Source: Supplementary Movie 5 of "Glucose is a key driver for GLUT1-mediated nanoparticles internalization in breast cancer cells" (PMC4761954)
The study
The authors coat cobalt ferrite nanoparticles (about 27 nm) with glucose or its fluorescent analogue 2-NBDG, give them to two human breast cancer lines, MDA-MB-231 (mesenchymal-like) and MCF7 (epithelial-like), and compare the lines. They also test the particles as absorbers of infrared laser light.

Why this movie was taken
It is one of four movies (4-7) of cells given 2-NBDG-coated nanoparticles and irradiated with a continuous 1064 nm laser, focused to a spot of about 4 µm² where particles are seen. A separate movie shows a cell without particles. The target is MDA-MB-231; whether MCF7 cells are also present here is not stated. Single grey transmitted-light panel, no fluorescent colour; 60x water objective, with an infrared filter before the camera. Printed labels give the laser power (1 mW in the first frame, 15 mW in the last) and a clock, apparently min:s, from 00:00 to 04:00. Scale bar 5 µm. Whether the stage was moved is not stated.

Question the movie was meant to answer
Does a nanoparticle-treated cell change during infrared irradiation as the power is raised, and if so how and when?

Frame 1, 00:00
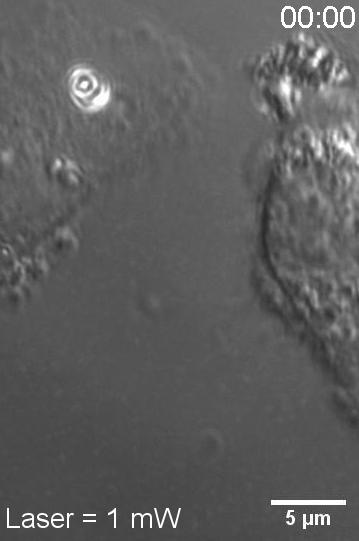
Two adherent human breast cancer cells, at least one probably the targeted MDA-MB-231 line, flank a cell-free strip of substrate. The left cell is spread into a thin, finely textured sheet, probably lamella, with a few refractile granules and a granular cluster near its lower margin. The right cell is thicker, with a sharp, smoothly curved edge and densely granular cytoplasm. In such cells, actin and its membrane attachments hold the margin in shape, while ATP-driven pumps and an intact membrane keep volume steady.

Glucose normally enters through GLUT transporters, but a 27 nm particle is far too large for their pore, so the glucose-coated particles would probably enter by endocytosis and collect in vesicles. Transmitted light shows refractile granules but cannot tell loaded endosomes from lysosomes or lipid droplets. Cobalt ferrite absorbs at 1064 nm, where water absorbs weakly, so the experiment asks whether particles turn light into enough local heat to damage membrane, cytoskeleton or proteins.

The ringed bright spot over the left cell, about 3 µm wide, is probably residual laser light scattered at the focus, and so marks the target. At 1 mW both cells look attached, with no obvious blebs or rupture; this is the baseline, though one frame cannot prove viability.

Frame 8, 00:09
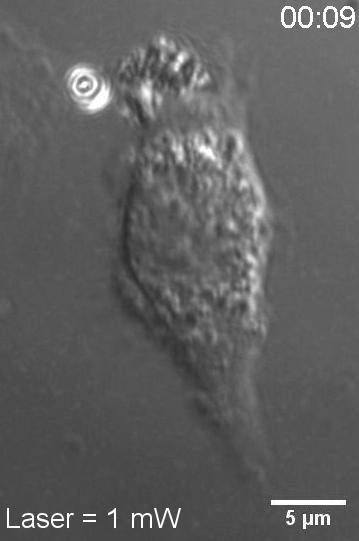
Neither cell visibly responds to about five seconds at 1 mW: the left cell's thin sheet keeps its texture and granules under the spot, and the right cell's outline and granule pattern persist. Both cells then shift together by about 9 µm within a few seconds while the spot stays put. Carcinoma cells usually crawl around a micrometre per minute or less, so this is almost certainly the stage being moved, not migration or contraction.

The right cell now comes fully into view as an elongated body with a tapering tail, a shape that fits mesenchymal-like MDA-MB-231, though shape alone cannot identify the line. A smoother band separates its refractile cluster from the granular body. The cluster now lies beside the spot, so it probably holds particles, in vesicles or stuck to the surface; transmitted light cannot say which.

This corrects the earlier note: the left cell was probably only the starting position, and the right cell is the likely target.

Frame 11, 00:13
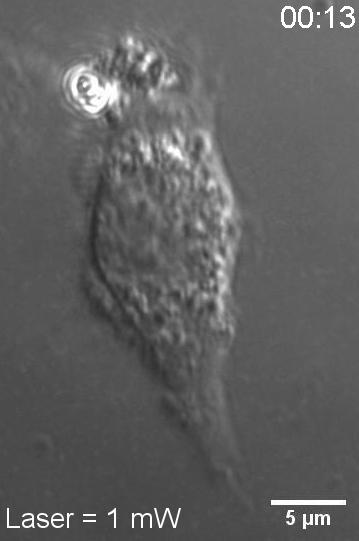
The cell now receives the laser at the near edge of its refractile cluster, and over these four seconds it shows no visible response at 1 mW. Cell body, tail and a faint mark on the substrate all shift together by about 2 µm, which strengthens the reading that the stage is being moved. Once the cluster meets the focus, the spot's neat rings break up and brighten on that side, because its granules scatter the beam; this does not by itself show absorption or heating.

The margin stays smooth, the granules keep their arrangement and no blebs form, so membrane and cortex appear to be holding. Heat spreads across micrometres of water within microseconds to milliseconds, so any particles in the beam would already be close to their steady local temperature. Either that rise is still too small, few particles lie in the beam, or damage to proteins and membranes needs longer to build up than the second or two of contact so far.

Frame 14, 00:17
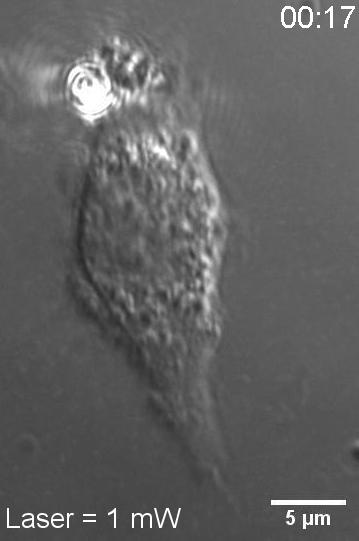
The cell still shows no visible response at 1 mW, even though more of its refractile cluster now lies under the focus. Cell body, tail tip and the faint substrate mark all move together by about 1 µm, so the operator is probably still steering the cluster into the beam; the cell is neither crawling nor pulling toward the light.

The focus grows brighter and throws a stray streak away from the cell, which fits granules or particle aggregates scattering more laser light. Scattering alone cannot reveal how much energy is absorbed as heat.

The cluster keeps its distance from the granular body, the margin stays smooth, and no bleb, swelling or vapour bubble appears. The cortex therefore seems to remain anchored to the membrane, with no sign of gross volume loss or gain. At roughly 0.25 mW/µm², any heating is probably mild or confined to the beam, although slower protein or membrane damage would not yet show in transmitted light.

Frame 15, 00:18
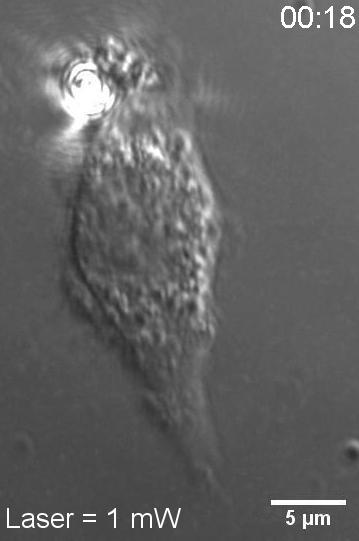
The cell still shows no clear response at 1 mW, now with slightly more of its refractile cluster in the beam. Over this second the cell body, tail tip and marks on the substrate all shift together by roughly 0.4 µm, so the stage is probably being nudged again.

The focus brightens and its stray streak swings to a new direction, as expected when a different group of granules or particle aggregates scatters the light. A row of bright specks along the body-facing side of the cluster fades at the same moment. It was probably scattered laser light, though a small rearrangement of granules within the cluster cannot be excluded.

The granular body keeps its pattern, including the ring-like structure near its shoulder, and the visible margin stays smooth without blebbing. Any heating has therefore not visibly disturbed the cortex or cytoplasm away from the focus; glare hides whatever is happening directly beneath it.

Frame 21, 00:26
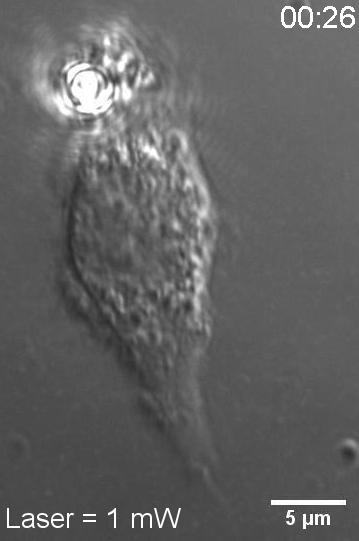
The cell now gets its first steady exposure of one place, about seven seconds at 1 mW, and shows no visible response. Cell, tail and substrate speck shift together by about 0.3 µm in the first second, probably a last stage adjustment, and then hold still.

With that shift the stray streak vanishes and bright specks reappear along the cluster's body-facing side, supporting the earlier view that their fading was a change in scattered light, not granules moving.

The scatter pattern then stays nearly constant. Because it is sensitive to submicrometre displacements, the granules or particle aggregates at the focus are probably held firmly, by crowded cytoplasm, cytoskeleton or surface attachment, with no sign of boiling or flow. The granular body and margin also keep their form without blebs. Heating at this power therefore seems too weak to cause rapid structural failure, though slow or purely molecular damage would remain invisible.

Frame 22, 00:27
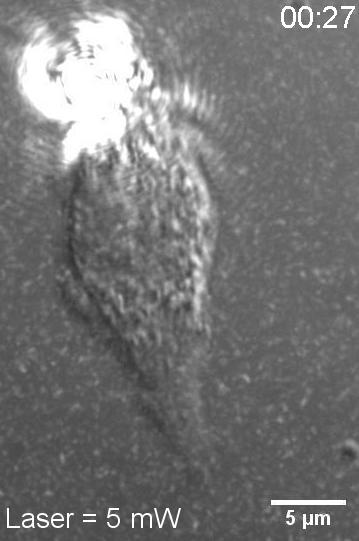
The cell has just met a fivefold increase in laser power, to 5 mW (roughly 1.25 mW/µm²), and shows no clear structural response within about a second. Any particles in the beam should warm in proportion to the power, so their temperature rise above the medium would be about five times that at 1 mW, though its size remains unknown.

The cell body keeps its outline, and the bright granules and ring-like structure near its shoulder stay in place, as does the substrate speck. The cytoplasm beyond the glare therefore seems to remain anchored, with no visible collapse, swelling or retraction. The tail looks fainter, but laser speckle now covers even cell-free substrate, so this is probably lost contrast rather than withdrawal.

Scattered light saturates the refractile cluster and spills onto the near end of the body. This does not map the heated region, and it could hide a small bleb, vapour bubble or membrane tear at the focus.

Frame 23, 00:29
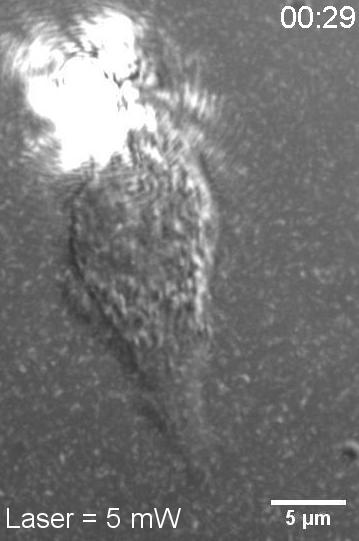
The target cell may be showing its first local response, probably a rearrangement of the structures in the beam within about two seconds at 5 mW. The scattered light is redistributed, with the outer ring breaking up and glare extending further along the near end of the body. At 1 mW this pattern held steady for seconds, so particle-bearing vesicles or aggregates may have shifted, through heating, softened cytoplasm or optical forces. The evidence is weak, however: cell body and tail also move together by about 0.1 µm, so a slight stage movement has put different material in the focus, and the power step makes the comparison imperfect.

Beside the glare, the cell margin now appears to bend inward by roughly half a micrometre. This could be early cortical retraction, but interference fringes cross it, so it remains tentative. Further away, the margin, granular body and tail persist, without obvious blebs or swelling. Any disturbance is therefore still confined near the focus, rather than a whole-cell collapse.

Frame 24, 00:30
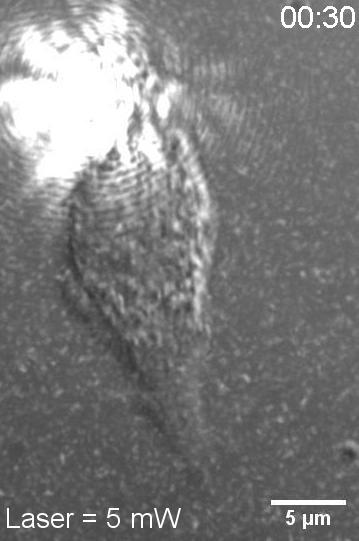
The structures in the beam are probably still rearranging at 5 mW, while the rest of the cell holds its form. Within about a second the scattered light spreads by more than 1 µm on the side away from the body, and new fringes cross the near end of the body. Cell body and tail slip back by about 0.1 µm to where they were at the start of this power, so the small displacement of a second ago has been undone. The scatter nevertheless does not return to its earlier pattern and covers about half as much area again as then. That favours a real change in the material at the focus, such as particle-bearing vesicles or aggregates moving through heating, softened cytoplasm or optical forces. A small beam adjustment remains possible.

The inward bend of the margin does not grow, so the retraction suggested earlier is not supported; it may be the cell's normal shoulder or an effect of the fringes. The opposite shoulder, with a dark-centred, ring-like structure, is clearer as glare there recedes, probably unmasked rather than newly formed. No bleb or swelling is visible outside the glare, so the cortex there appears intact.

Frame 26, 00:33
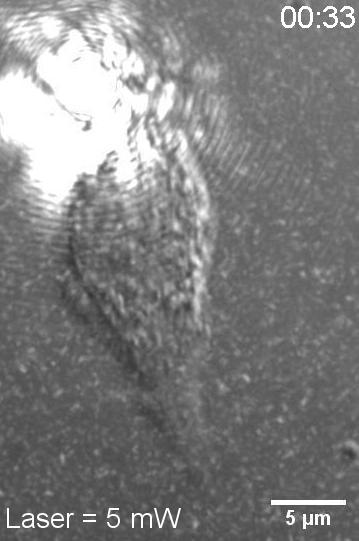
The material under the beam is probably still rearranging, and now it does so gradually at a constant 5 mW. The substrate speck and the granules of body and tail hold still, yet over about three seconds a dark interference line opens and lengthens inside the glare, and a bright lobe advances about 1.5 µm beside the body's near shoulder. Heat should level off around the focus in milliseconds, so a change lasting seconds points to something slower. Particle-laden vesicles may be shifting, cytoplasm may be softening as proteins denature, or optical forces may be gathering aggregates. Slow beam or focus drift remains possible.

The dark line is most likely where scattered waves cancel, and cannot be read as a membrane tear. The shoulder margin stays in place beside the advancing lobe, and the body neither blebs nor swells. The cell's cortex and adhesion outside the glare therefore appear intact, so any damage is still local.

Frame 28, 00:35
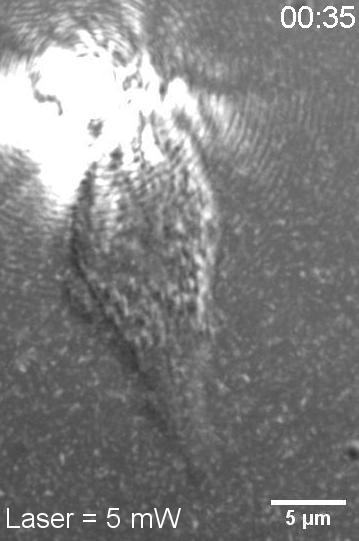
The cell is still structurally intact at 5 mW, and this interval adds only weak evidence that heating is rearranging material at the focus. Cell body, tail and substrate speck shift together by about 0.3 µm over two seconds, so the stage probably moved or drifted slightly. That alone brings different granules or particle aggregates into the beam and can change the scatter, as it did at 1 mW. Slow internal movement may contribute, but cannot be separated here.

The dark line in the glare breaks up within about a second, leaving a small dark spot and a kinked remnant. This supports interference rather than a tear in the membrane; the spot cannot be identified as a vapour bubble.

As glare recedes from one shoulder, the cell reveals a continuous margin closer to the focus. The body neither blebs nor swells, and the tail stays extended, so cortex and adhesions appear to hold outside the glare.

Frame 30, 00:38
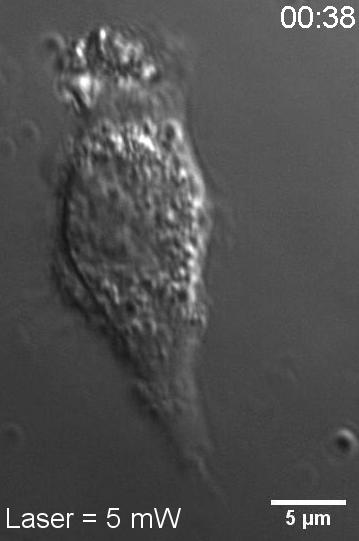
The cell comes out of roughly ten seconds at 5 mW with its body intact but its refractile cluster visibly rearranged. The scattered light is gone from the image after one dark frame, so the infrared filter was probably inserted; the label still reads 5 mW, and heating may continue.

During the first eleven seconds, before the beam covered it, the cluster kept nearly the same granule pattern. Now its granules are regrouped into fewer, brighter pieces, and the clump at its corner has a new, wedge-like form. Granules in the adjoining body match their earlier arrangement closely, so a focus change or stage shift is a poor explanation. The part of the cluster still visible at 00:26 had the old pattern, which places most of the change in the twelve seconds since then, largely under glare at 5 mW. This is the first direct sign of a response, and it supports the earlier suspicion that material at the focus was moving. Heat-softened cytoplasm, shifting particle-laden vesicles or optical forces could do this; ordinary ruffling is possible but less likely after the stillness before.

The dark line and spot leave no matching tear or bubble, supporting interference. The ring-like structure, probably a vesicle or vacuole, remains at the shoulder, and granules still surround a smoother oval that is probably the nucleus. The margin is continuous and the tail extended, so cortex, volume control and adhesion have not grossly failed.

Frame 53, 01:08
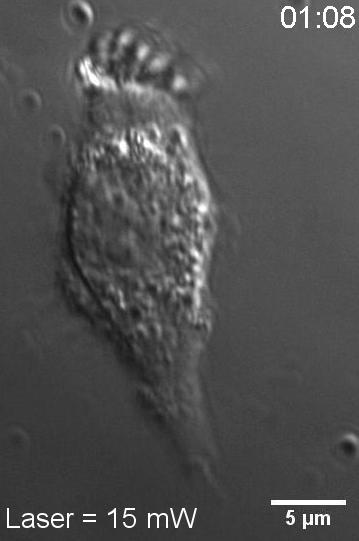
The target cell's response continues and grows clearer in the refractile cluster after the step to 15 mW at 00:39 (roughly 3.75 mW/µm²). The cluster still looks finely granular at 00:43; by 00:45 its bright clump changes shape within one second, and over the next ten seconds the granules coarsen into a fan of rounded lobes about 1 µm across, which slides sideways by nearly 1 µm by 01:01. The clump then jumps twice more: at about 01:03 it narrows into a bright rod further from the body, and at about 01:06 it and the fan move together. A sharp arched border now separates cluster from smoother band. Body granules keep constant sharpness throughout, so focus drift is an unlikely explanation.

Particle heating has probably weakened membrane-cortex attachment, letting pressure inflate small blebs, or made vesicles swell and fuse. Ordinary ruffling or optical forces remain possible, and transmitted light cannot separate these. Slow coarsening broken by abrupt jumps suggests damage accumulating until attachments give way, rather than explosive boiling.

The body neither swells nor rounds up, and the tail stays extended, so cortex and adhesions hold away from the cluster. The missing glare at 15 mW suggests the infrared filter is in place, though the beam itself is no longer visible.

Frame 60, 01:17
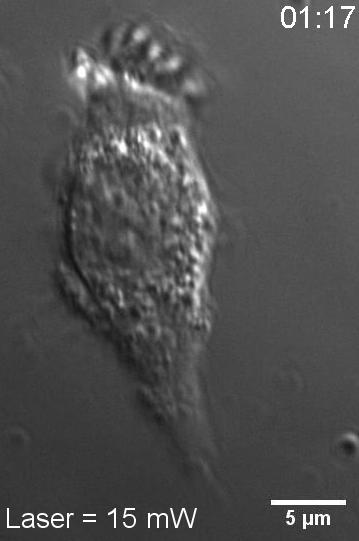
The irradiated end of the cell is now deforming in a step rather than creeping. The bright clump opens into a small loop at about 01:11; then, between about 01:13 and 01:15, it draws into a spike, splits and splays away from the lobed fan, which slides sideways by at least 0.5 µm. After that the new arrangement largely holds. A thin line across the smoother band also becomes clearer beneath the split and is probably a fold.

The fan moves while keeping much of its lobe spacing, so its lobes are probably mechanically linked, as folds or a shared cortex would be. This weakens my earlier idea of separate inflating blebs. Actin growth usually advances an edge by no more than about 0.1 µm per second, but a ruffle can swing passively faster than that, so speed alone does not exclude ruffling. Heat-weakened cortex or adhesions giving way under tension would explain the sudden step and the halt after it, though optical or flow forces could contribute.

Body granules, tail and substrate speck hold still, so neither stage motion nor whole-cell collapse explains it.

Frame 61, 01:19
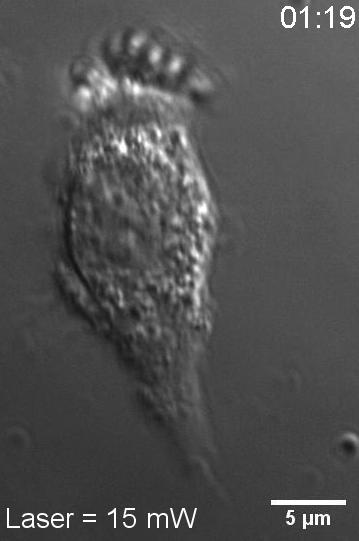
The irradiated end of the cell keeps deforming at 15 mW, and one corner appears to recoil. At 01:17 the outer part of the split clump was drawn out into a sharp spike in line with a straight edge of the smoother band. By 01:19 the spike is gone: its brightest material lies about 1.4 µm nearer the body, and a rounded, dark-rimmed lobe occupies its former place. The edge and the fold-like line in the band fade as well, as expected if taut or folded cortex slackened when a local attachment gave way. The new lobe could be a small bleb or a curled membrane flap.

The fan's lobes become rounder and more evenly spaced, which fits a thin sheet buckling into pleats, though tilt through focus would look similar. Body granules and tail hold still, so mechanical failure, if that is the cause, remains local.

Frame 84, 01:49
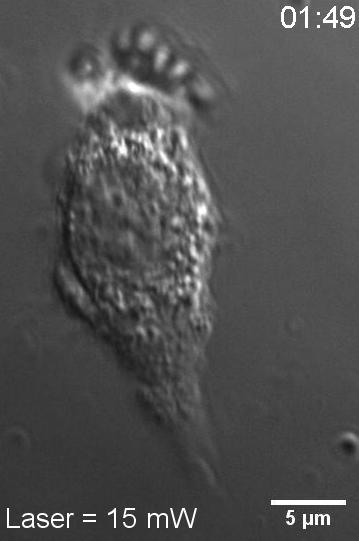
The irradiated end of the cell settles from abrupt movement into slow reshaping at 15 mW, with one reversible lurch. Within about five seconds the splayed clump merges into a diffuse bright patch. The dark-rimmed lobe beside it rounds up and separates from the fan, reaching about 2 µm, and persists. That favours a bleb, where membrane has come away from weakened cortex, over a curled flap, though it could also be a swollen vesicle.

At about 01:30 the lobe, patch and fan all jump outward within a second, by a few tenths of a micrometre, and about four seconds later they snap back almost exactly, while the body does not move. These parts are therefore probably connected and elastic, switching between two positions; a flicker in optical or flow forces could also do this. Otherwise the fan shifts by only about 0.4 µm, as one sheet.

The smoother band narrows on the lobe's side into a low dome, probably because its cortex is contracting or has lost an attachment there.

Along the opposite flank, well away from the treated end, a lumpy side fold becomes smoother, more sharply outlined and about 0.2 µm further out. This may be slight swelling, spontaneous membrane movement or a small focus change, so spreading damage is unproven. The granular body and tail largely hold, showing no collapse or whole-cell swelling.

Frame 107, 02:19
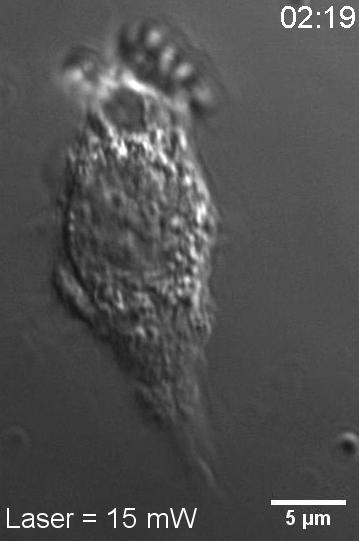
The cell continues to reshape slowly near the treated end at 15 mW, and the clearest change has reached the smoother band between cluster and body. Over about twenty seconds a smooth, nearly granule-free pocket, roughly 2.5 µm across, becomes sharply bordered there, and a ridge running from it to the granular body stands out. The pocket may be a swelling vacuole, a membrane blister or cytoplasm thinning between contracting cortical strands; transmitted light cannot tell which. Its gradual appearance fits slow fluid movement or cortical relaxation better than a burst.

The dark-rimmed lobe loses the body-facing half of its rim by about 02:04, where a bright, patchy mass spreads over it, but its outer rim and bright centre remain visible. The structure has therefore been partly covered or flattened rather than lost. A bleb beginning to retract as actin reassembles beneath it, as in other cells, would fit, but so would partial deflation, or neighbouring membrane folding across it.

The fan keeps its linked lobes, creeping by only about 0.3 µm in the same direction as before. Granular body, flank fold and tail hold their form, so visible disruption remains confined to this end.

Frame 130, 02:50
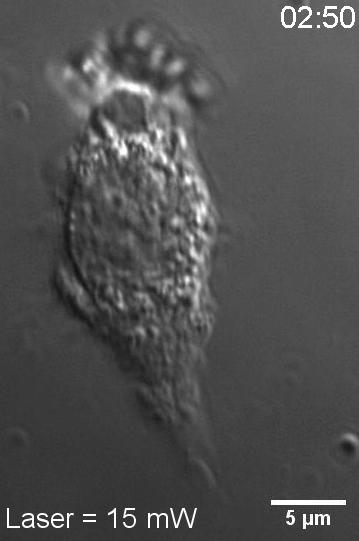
The treated end of the cell yields in another short step at 15 mW, then settles. At 02:30 the fan's lobes jump sideways together by about 0.6 µm within roughly a second, reversing the direction in which they had been creeping, while the patchy mass beside them spreads toward the body's shoulder. Over the next five seconds that mass opens into a pale, thin-walled loop with brighter folds, and the pocket's outer border levels from a slanting ridge into a low arch, in places about 0.3 µm nearer the body. Slow creep followed by a fast backward jump is what a stretched elastic sheet does when an attachment slips, so fan, border and mass are probably one connected sheet of membrane and cortex, shedding stored tension. The loop could be a loose fold or a shallow new bleb; ordinary ruffling remains possible.

The pocket barely enlarges and looks angular rather than round. That weakens my idea of a swelling vacuole and favours thin cytoplasm framed by taut cortical strands.

Body granules, flank fold and tail stay in place, so neither swelling nor retraction is visibly spreading, despite well over a minute at this power.

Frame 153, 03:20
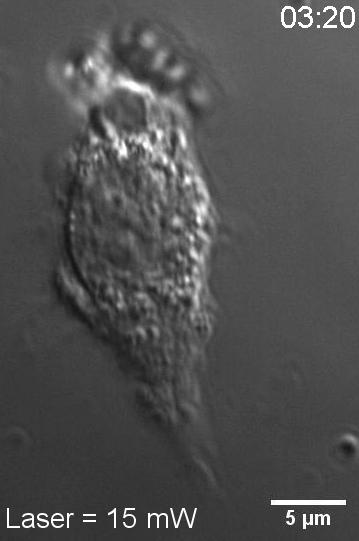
The treated end of the cell has nearly come to rest, although the label still reads 15 mW after more than two minutes. The fan's lobes creep together by roughly 0.3 µm and the pale loop beside them closes into a slightly more compact, lumpy mass, with no step like those before. The pocket keeps its straight-sided outline and its size, which again favours a space held open by cortical strands over a filling vacuole.

Local temperature should be constant at constant power, so this pause suggests that the weakened cortex has slackened into a new mechanical balance, or that particles have been carried out of the beam.

Most body granules barely shift, whereas vesicles in active cells often travel micrometres within half a minute. Stiffened cytoplasm or lost ATP could explain this, but the body was also still at 1 mW, so it cannot be blamed on the laser. Body outline, flank fold and tail hold, with no sign of gross rupture; viability remains untested.

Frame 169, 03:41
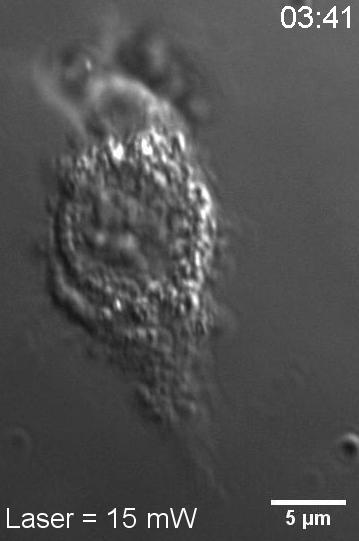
The cell's calm breaks: after little change until about 03:31, the whole cell body begins to change within about a second at constant 15 mW, and keeps changing for the next ten. The onset at 03:32 is seen together at the treated end, through the granular body, on both flanks and at the tail base, with no visible wave travelling from the laser. Part of that first step may be a slight shift of stage or focus, but the continuing change is not, because empty substrate and its speck stay quiet.

The pocket's straight border bows into a soft, wider dome, which suggests that its cortical strands have slackened or been pushed out by pressure. Beside it, the pale loop balloons outward by about 1 µm and the fan blurs. One flank margin moves out by about 0.6 µm, and granules and nucleolus-like bodies come into view differently, so the cell is probably swelling or thickening. From about 03:39 small, pale blebs appear along the other flank, and by 03:41 a larger one stands beside the base of the tail, far from the treated end.

A cell-wide rise in pressure would fit: heat damage could have made the membrane leaky or stopped its ion pumps, letting salt and water enter; cortical failure with rounding is an alternative. The tail remains extended, without visible rupture. The earlier near-rest was therefore a lull, not a lasting mechanical balance.

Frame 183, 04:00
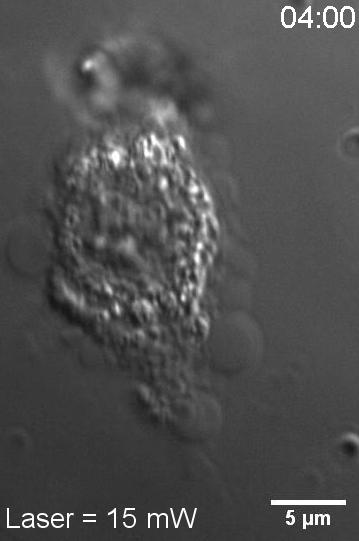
The cell now blebs along its whole length, so the damage is no longer confined to the treated end. Smooth, rounded, granule-free bulges grow on both flanks and, from about 03:49, at the end of the granular tail base, about 24 µm from the treated clump. The largest, beside the body's lower shoulder, reaches about 4 µm and slows after about 03:54. None visibly retracts, although twenty seconds is short for judging that.

Their pale, clear content suggests dilute fluid pushing membrane away from cortex, supporting the earlier idea of raised pressure and water entry. Because heating falls off with distance from particles, failure this far away probably reflects calcium entry, ATP loss or ion leak throughout the cell. In other cells ATP depletion weakens membrane-cytoskeleton attachment until internal pressure drives blebs (PMC3513597). Unloaded membrane and cortex damaged by stray particles elsewhere remains possible.

At the treated end, the dome's arch breaks at 03:45 and a new bright edge forms beside it by 03:47, which then sinks into blur; cortical collapse is probable. Granules shift by only about 0.2 µm, mostly tailward. The blebs' continuous outlines argue against wholesale membrane rupture; the pattern resembles oncotic injury, but death is untested.

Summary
A cancer cell keeps its shape because an actin cortex is tied to its membrane, while ion pumps and an intact membrane control its volume. Cobalt ferrite particles, probably in vesicles or stuck to the surface, could turn infrared light into local heat that disturbs both. The elongated target, probably MDA-MB-231, showed no visible change at 1 mW (contact from about 00:10 to 00:26). Its refractile cluster was rearranged when the glare cleared at 00:38, after roughly ten seconds at 5 mW, while the body beside it was unchanged. At 15 mW (from 00:39) the cluster coarsened into a lobed fan within about fifteen seconds. The treated end then yielded in short steps (about 01:03–01:06, 01:13–01:19 and 02:30), with a reversible lurch at 01:30 and slow creep between, probably as cortex or attachments gave way. At about 03:32 the whole body began to change at once: a flank margin moved outward, and small blebs appeared by 03:41. By 04:00 smooth, granule-free blebs lined both flanks and the tail base, probably from raised internal pressure and cortical detachment.

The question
Partly. The cell clearly changes during irradiation: 00:26 shows it intact at 1 mW, 00:38 a rearranged cluster after 5 mW, 01:49 a reshaped treated end at 15 mW, and 04:00 widespread blebbing. The change is therefore local within about ten seconds at 5 mW and cell-wide only after nearly three minutes at 15 mW. Cause is less clear. Power and cumulative exposure rise together, the beam cannot be seen after 00:38, and temperature and particle position are not shown. The first cell leaves view, so this movie has no unirradiated neighbour. In Supplementary Movie 8 of the same paper a cell keeps its form through about two minutes labelled 15 mW, with no fan or blebs, so 15 mW alone need not do this; whether that is the particle-free cell is not stated in the material seen here. Death is not tested, and one cell cannot compare the two lines.

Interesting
First, the body starts to change almost simultaneously along its length at 03:32, and blebs form up to about 24 µm from the treated clump, minutes after the local changes. A cell-wide threshold, such as failing ion pumps, calcium entry or ATP loss, may have been crossed; dispersed particles are an alternative. Confidence is moderate for delayed, cell-wide onset, low for mechanism. Calcium and ATP reporters, with propidium iodide and an intracellular temperature probe, could separate these.

Second, the treated end creeps and then slips at constant power, and its lobes move together; at 02:30 they jump back about 0.6 µm in roughly a second, against the creep. A stretched cortical sheet may lose attachments one by one; optical forces or ruffling remain possible. Confidence is moderate. LifeAct and membrane imaging, myosin inhibition and a particle-free cell at equal power would test it.

Third, granules shift by only about 0.4 µm while clear blebs up to 4 µm swell beside them. Fluid may be filtering through a stiff or gelled cytoplasm; confidence is low, because granules were also still at 1 mW. Particle-tracking rheology and raised external osmolarity, which should shrink pressure-driven blebs, could test this.

